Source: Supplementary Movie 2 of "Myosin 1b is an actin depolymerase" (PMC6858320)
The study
The authors use in vitro gliding assays with purified proteins and TIRF microscopy to test how the motor myosin 1b (Myo1b), fixed on glass or bound to a lipid bilayer, affects single actin filaments. Actin is from rabbit muscle; full-length Myo1b is purified from HEK293 cells. No cells are filmed.

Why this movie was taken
It compares ATP levels and motor densities using phalloidin-stabilized filaments on glass. Greyscale signal is fluorescent phalloidin on actin (Alexa547 in the supplement, Alexa594 in the methods); Myo1b is not shown. Four panels: a, no Myo1b, 0.2 mM ATP; b, high-density Myo1b (8000 per µm²), 0.2 mM ATP; c, high density, 2 mM ATP; d, low density (400 per µm²), 2 mM ATP. Wide-field views come first, then close-ups of single filaments, at a larger scale; white arrows relate to the initial position of the chosen filament. The clock is in seconds (0 in the first frame, 120 in the last) and may restart at the close-ups; related kymographs use 10 s per image. Scale bar probably 5 µm.

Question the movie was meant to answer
Do stabilized filaments change position over time, and does this differ with Myo1b, ATP concentration or motor density?

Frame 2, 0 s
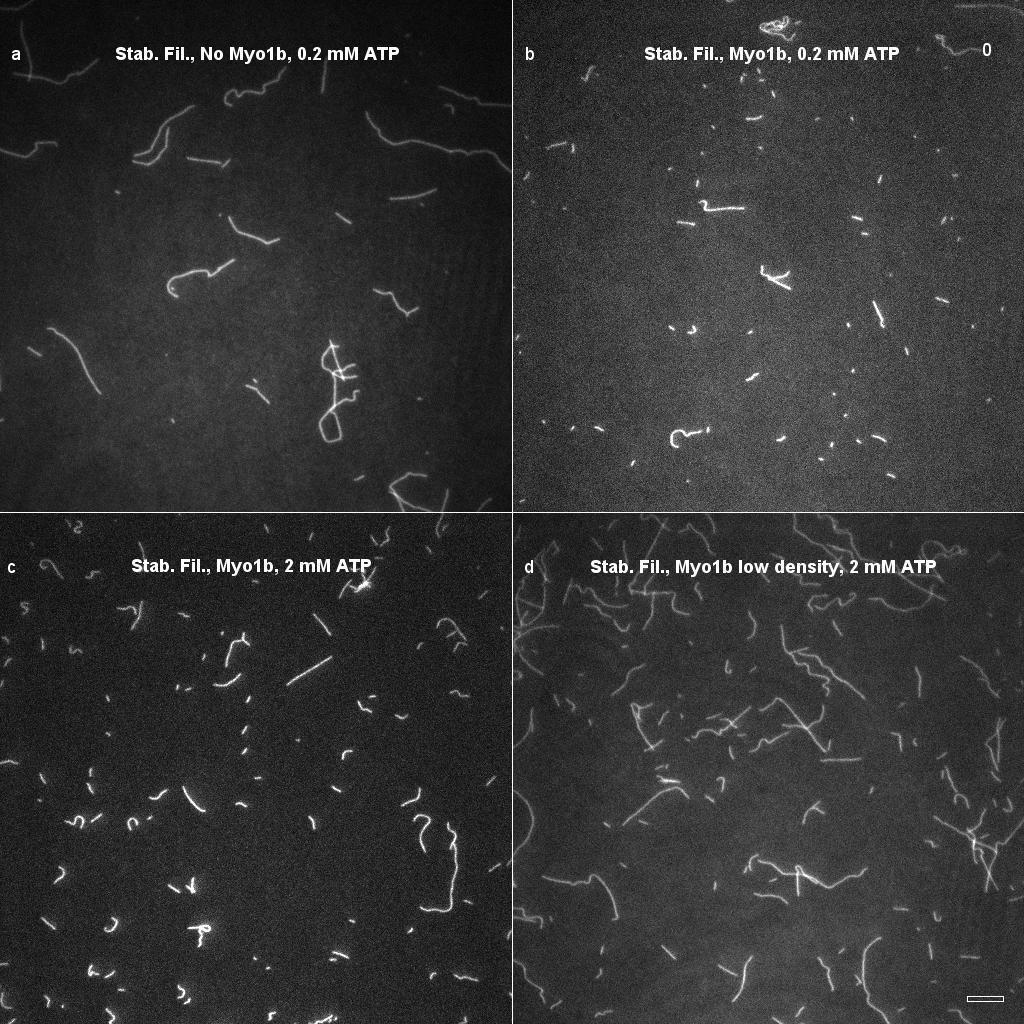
The system is a minimal motor assay: actin filaments stapled by phalloidin, which blocks subunit loss, rest on glass bearing immobilized Myo1b, a single-headed class I myosin. Each head binds actin, makes a power stroke while releasing phosphate and ADP, then detaches when ATP binds. Because Myo1b walks toward the barbed end, a fixed layer of motors should propel a filament with its pointed end leading. Lower ATP should prolong attachment and slow gliding, while sparse motors provide fewer heads per filament. With filament length held steady by phalloidin, a change of position would report transport.

At time zero, individual filaments already lie in focus near the surface in all four conditions, including without Myo1b, so some must be retained by means other than the motor; a related Myo1b assay adds methylcellulose (PMC7522023), which crowds filaments against the glass. Many bend within a micrometre or two, sharper than thermal bending of stiff actin would usually produce, suggesting they are pinned or constrained; similar loops without Myo1b mean this need not be motor force. The typical filament is shortest on dense Myo1b at 0.2 mM ATP (median near 0.5 µm if the bar is 5 µm), longer at 2 mM (near 1.2 µm) and longest without motor (near 2.7 µm). Sparse Myo1b carries a mixture: many filaments as short as those on dense motors at 2 mM, plus many long ones. Motor-driven breakage before recording could explain this: muscle myosin fragments sliding actin more at high density and low ATP (PMC4995457). Shearing during preparation could too. One frame cannot show whether any are gliding.

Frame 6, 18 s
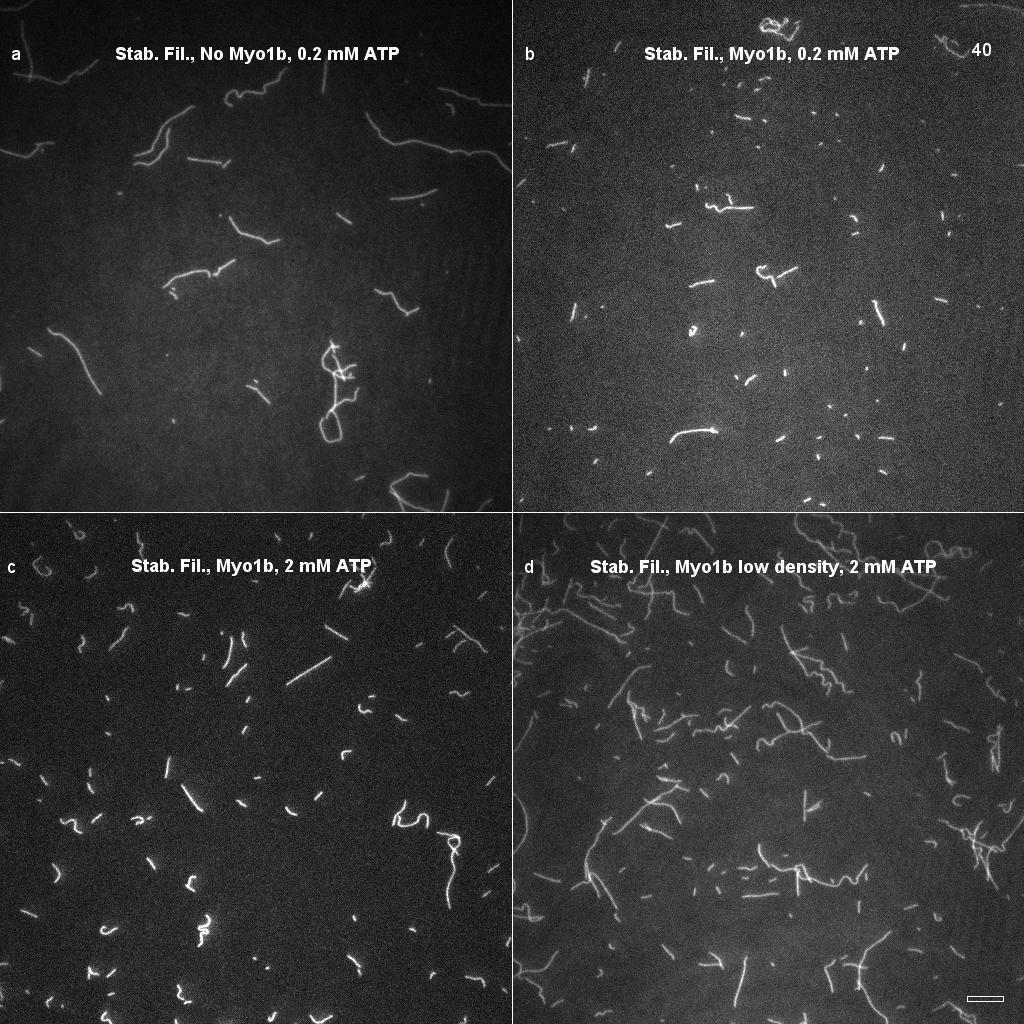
Immobilized Myo1b is now converting ATP hydrolysis into filament gliding. Over the 40 s on the movie's clock, filaments without motor keep their positions, while many on Myo1b move lengthwise at both ATP levels and both densities. On dense motors at 2 mM ATP, a long L-shaped filament pulls its short arm around the corner, so its tail follows roughly the filament's own path, as expected when heads all along a polar filament push the same way. Its front loops up, probably because it meets resistance while motors behind keep pushing. Its tail advances about 4 µm, if the bar is 5 µm, which makes it one of the fastest. Short filaments that move typically glide at about 50 nm/s on dense motors at 2 mM ATP, against about 33 nm/s at 0.2 mM and about 33 nm/s on sparse motors. This fits ATP-limited detachment, but each group holds only 6 to 16 moving filaments. Roughly 40 to 50% of the short filaments on Myo1b barely move in every condition, probably stuck or held by inactive heads.

At low density, a long filament crumples into waves, suggesting uneven drive or pinning. One hooked filament breaks without Myo1b, so phalloidin does not prevent fragmentation and short filaments need not all be the motor's work.

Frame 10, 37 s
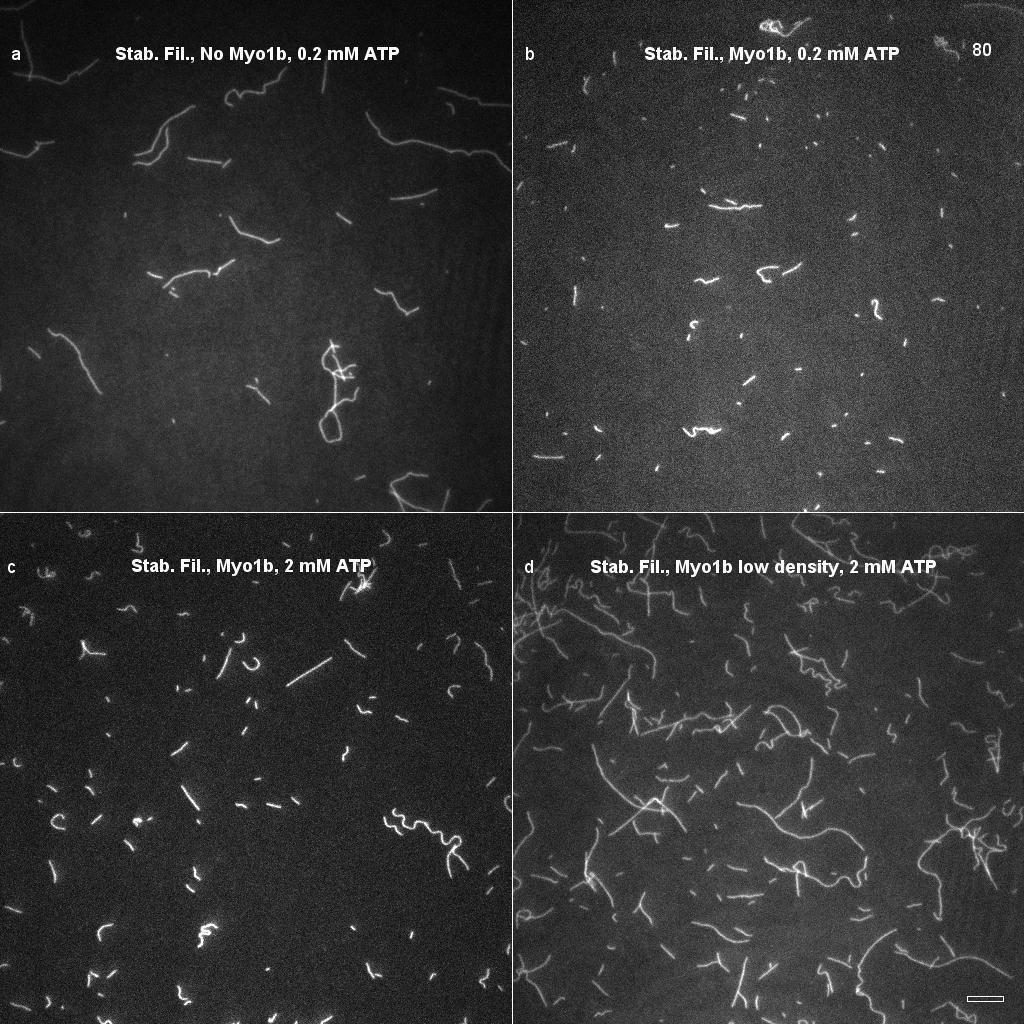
Myo1b keeps transporting stabilized filaments, and blocked filaments now show the force it builds. On dense motors at 0.2 mM ATP, a gently curved filament's trailing end advances about 2 µm in 40 s while its front barely moves, so its middle buckles into waves: probably the tip is pinned while heads behind keep pushing. A straight filament nearby curls into a hook. At 2 mM ATP, the looped filament's tail again advances about 4 µm. Its loop opens into a wavy chain that meets or overlaps a neighbour, so where one filament ends is unclear. Among short moving filaments the ATP difference is now smaller, about 40 nm/s at 2 mM against 28 nm/s at 0.2 mM on dense motors, which still fits faster ATP-driven detachment.

At low density, several long filaments appear within 10 to 20 s, too fast and too scattered for growth of phalloidin-stabilized actin; they are probably landing from solution. Two of them come down touching in a Y, which is probably overlap, since no branching protein is described. A short one also lands without Myo1b, where the others stay put, so new arrivals must not be counted as gliding.

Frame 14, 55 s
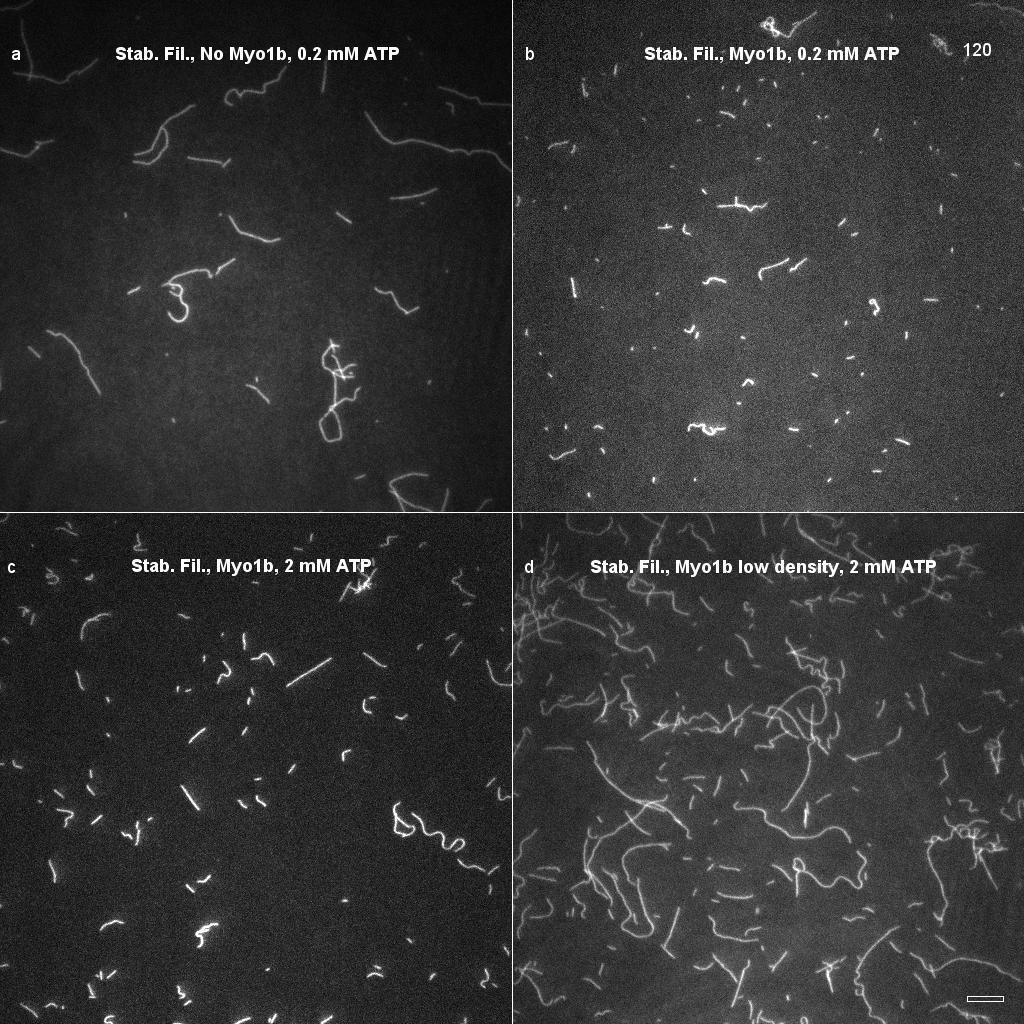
Myo1b is still driving transport at 120 s on the clock, and direction is set filament by filament. On dense motors at 2 mM ATP, two filaments that had come together in a Y separate and glide apart in opposite directions. That is expected if non-directional heads pull each filament according to its own polarity, and it argues against drift. The wavy chain and its overlapping partner also separate: the partner slides at least 2 µm away, leaving a gap. They were probably two filaments, though a break is possible. Nearby, two straight filaments never move, so dense motors do not guarantee gliding; inactive heads probably hold them.

At 0.2 mM ATP, a hook straightens as its front advances about 1.5 to 2 µm and its tail follows, suggesting a released tip or an ordinary turn. Short moving filaments now average much the same speed in all three motor conditions, near 28 nm/s, so the earlier ATP gap has closed, at least in this small sample.

At low density, a long hairpin settles over about 20 to 30 s, then ripples, and the two long filaments that landed in a Y come apart: one withdraws while the other hooks at its tip and buckles behind it. Without Myo1b, one curved filament lands and a short one appears displaced, probably through detachment or landing; the rest stay put, so sustained gliding depends on the motor.

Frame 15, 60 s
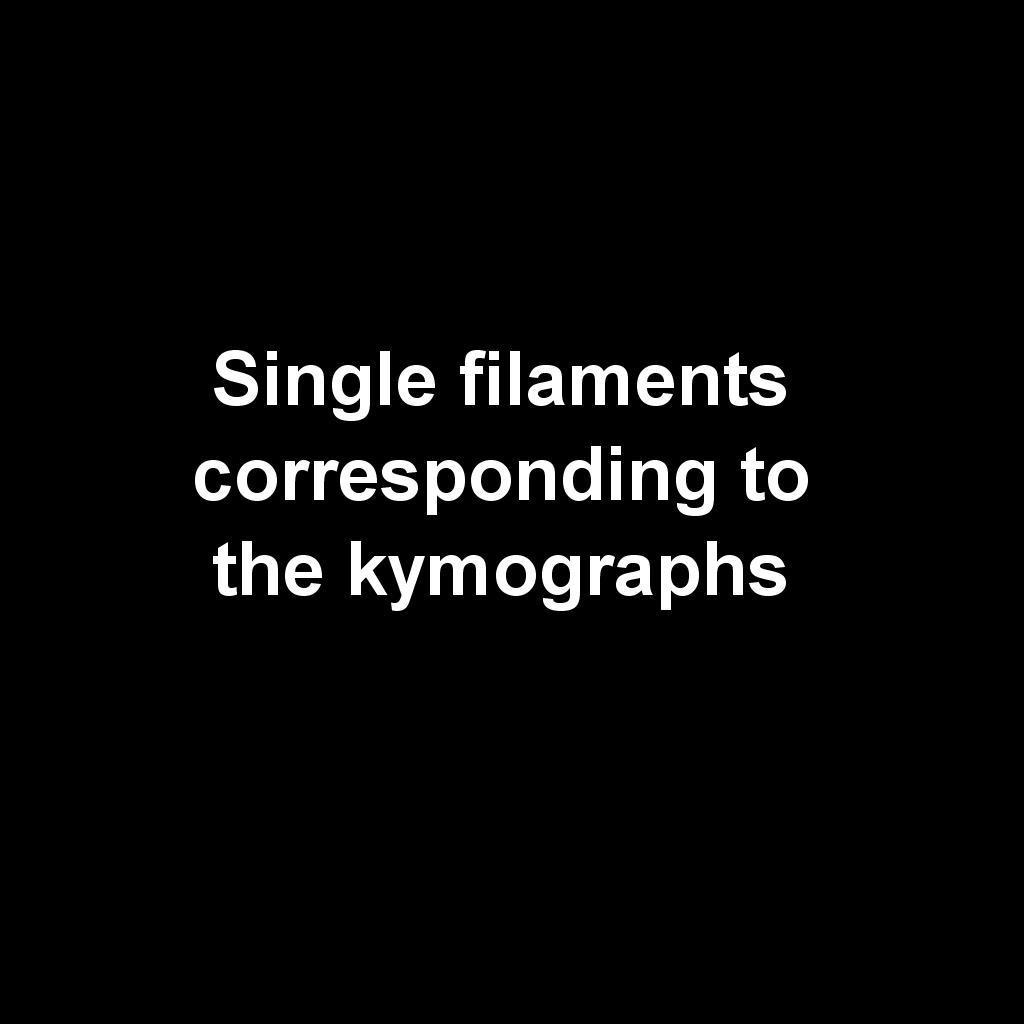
No actin is visible here: a title card separates the wide fields from the single filaments used for the kymographs, so it adds no evidence about Myo1b activity.

The coming close-ups can test something the crowded fields could not, which is whether a filament's two ends move together. If motors only transport a phalloidin-stabilized filament, both ends should advance equally and its length should hold. If one end moved while the other stayed put, that would suggest subunit loss, breakage, or buckling against a pinned tip. Filaments chosen for kymographs are probably isolated and fairly straight, so they should give cleaner gliding speeds at each ATP level and motor density, but they will not represent the stalled, looped or newly landed filaments seen earlier.

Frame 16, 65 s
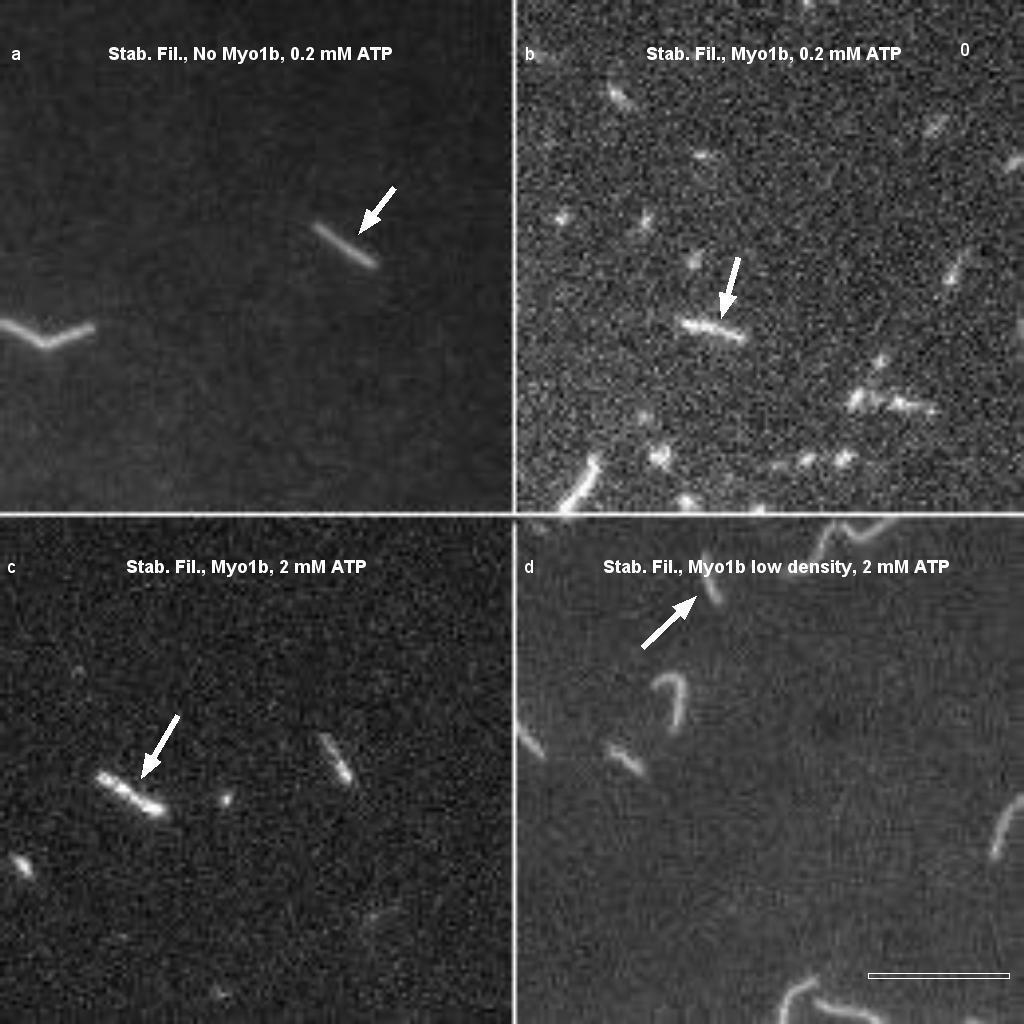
Single phalloidin-stabilized filaments are back at their starting point, with the clock at 0, so no Myo1b-driven movement can be read yet. Without motor and at low density, these are filaments from the wide fields, enlarged about fourfold and replayed from the start, so what follows there is a closer look at the same events rather than a new experiment. The arrowed filaments are all short and fairly straight, about 2 to 3 µm if the bar is 5 µm; the low-density one is partly hidden by the label. Nothing in their shape reveals which end is barbed, so gliding direction cannot be predicted.

If most motors are active and reach about 10 nm to either side, such a filament would have several hundred Myo1b heads within range at high density but only about 15 to 20 at low density. Even the sparse surface could therefore probably hold and push it.

On dense motors, filaments look speckled, probably from uneven labelling and noise. Any lasting speckles that travel with both ends would favour transport over subunit exchange. A sharply kinked filament without Myo1b, already kinked in the wide field, shows at closer range that bending does not require motor force.

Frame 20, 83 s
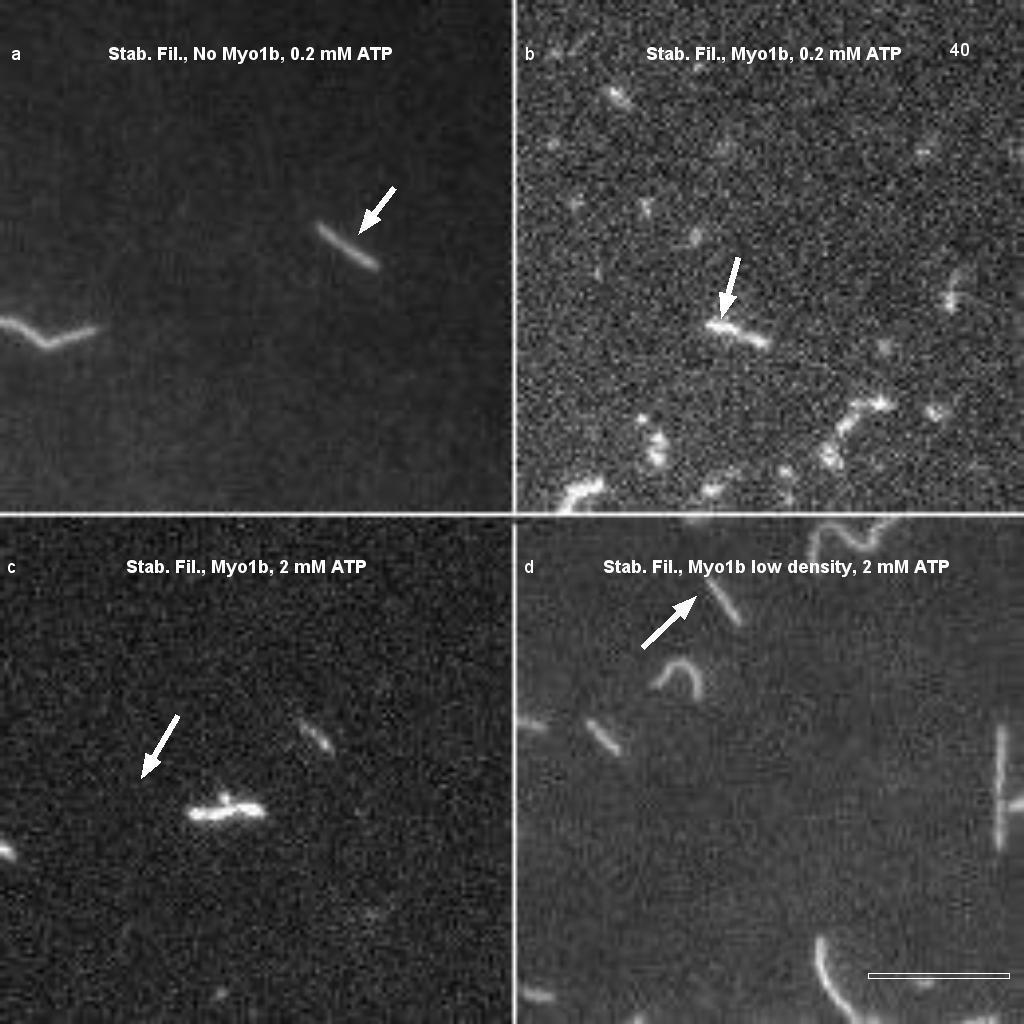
Myo1b is transporting stabilized filaments as intact units. On dense motors at 2 mM ATP, the arrowed filament's two ends both advance about 3.5 µm in 40 s (roughly 90 nm/s if the bar is 5 µm) and its length holds near 2.6 µm, so this is gliding, not subunit gain at one end and loss at the other. Its leading end, presumably the pointed end, bends around its course while the tail follows. A second filament moves the opposite way, ruling out drift. At 0.2 mM ATP, the arrowed filament's ends move together by only about 0.9 µm, supporting the idea that scarce ATP slows head detachment.

At low density, the arrowed filament's visible end advances about 1 µm; its other end is hidden by the label. A neighbour swings before continuing, probably because so few heads hold it that it can pivot. Sparse motors thus still move actin, but apparently more slowly at this ATP level. Without Myo1b, filaments stay essentially in place.

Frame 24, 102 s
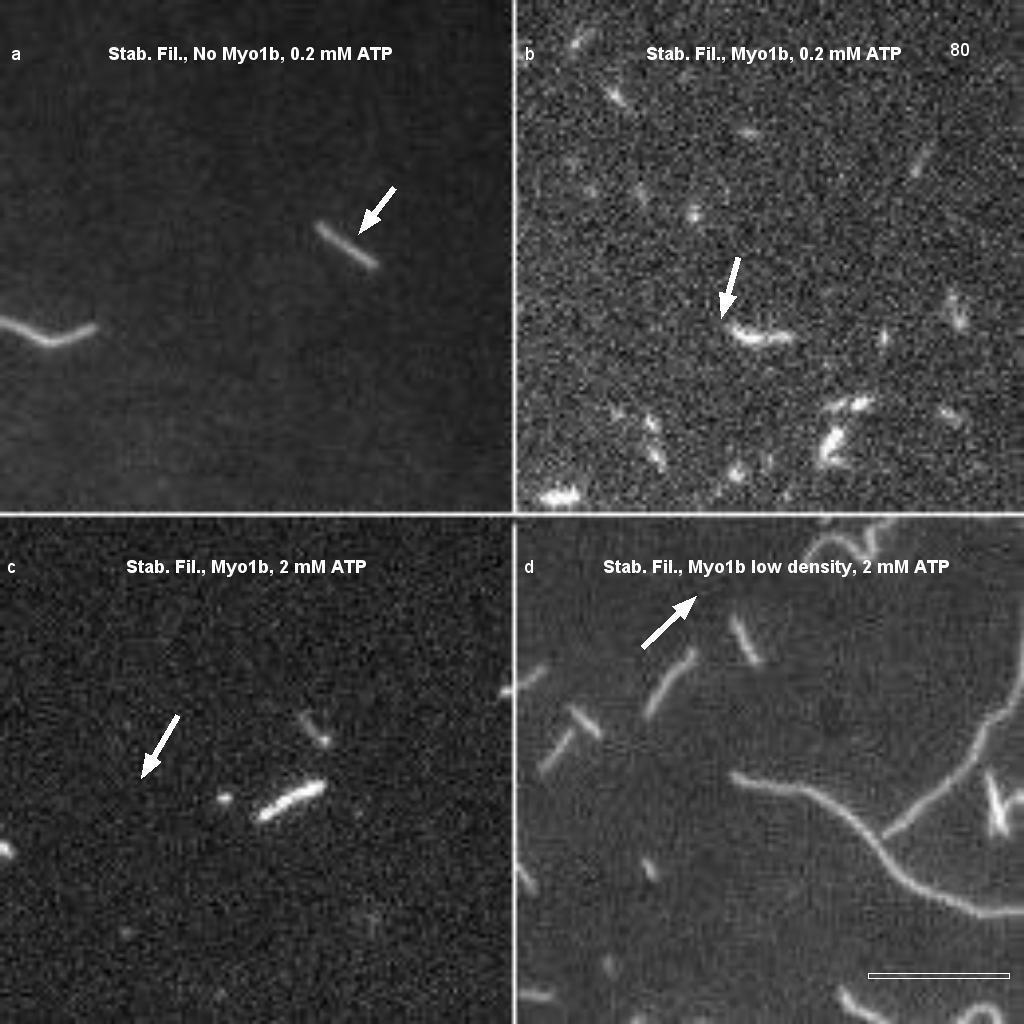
Myo1b keeps carrying stabilized filaments whole, and the low-density filament, now fully in view, passes the same test: its ends advance together by about 1.5 µm in 40 s (roughly 40 nm/s if the bar is 5 µm), while a neighbour glides the opposite way. On dense motors, the arrowed filament covers about 2.4 µm at 2 mM ATP, slower than before, and passes a spot of actin that stays put, probably a stuck fragment. At 0.2 mM it again advances about 0.9 µm. The ATP effect holds for these chosen filaments, but the density difference has narrowed.

Sparse motors also leave filaments freer to change shape. An arched filament opens out over 30 s, its ends moving apart, then nearly stops: probably elastic straightening as a few heads let go. Two long filaments appear in a Y-shaped contact within 10 s and show more of their length 10 s later. This is the landing already seen in the low-density wide field, now magnified: each filament settles piece by piece onto the surface, and their contact is probably overlap, since no branching protein is described. Without Myo1b, the arrowed filament stays put and the kinked one only relaxes slightly.

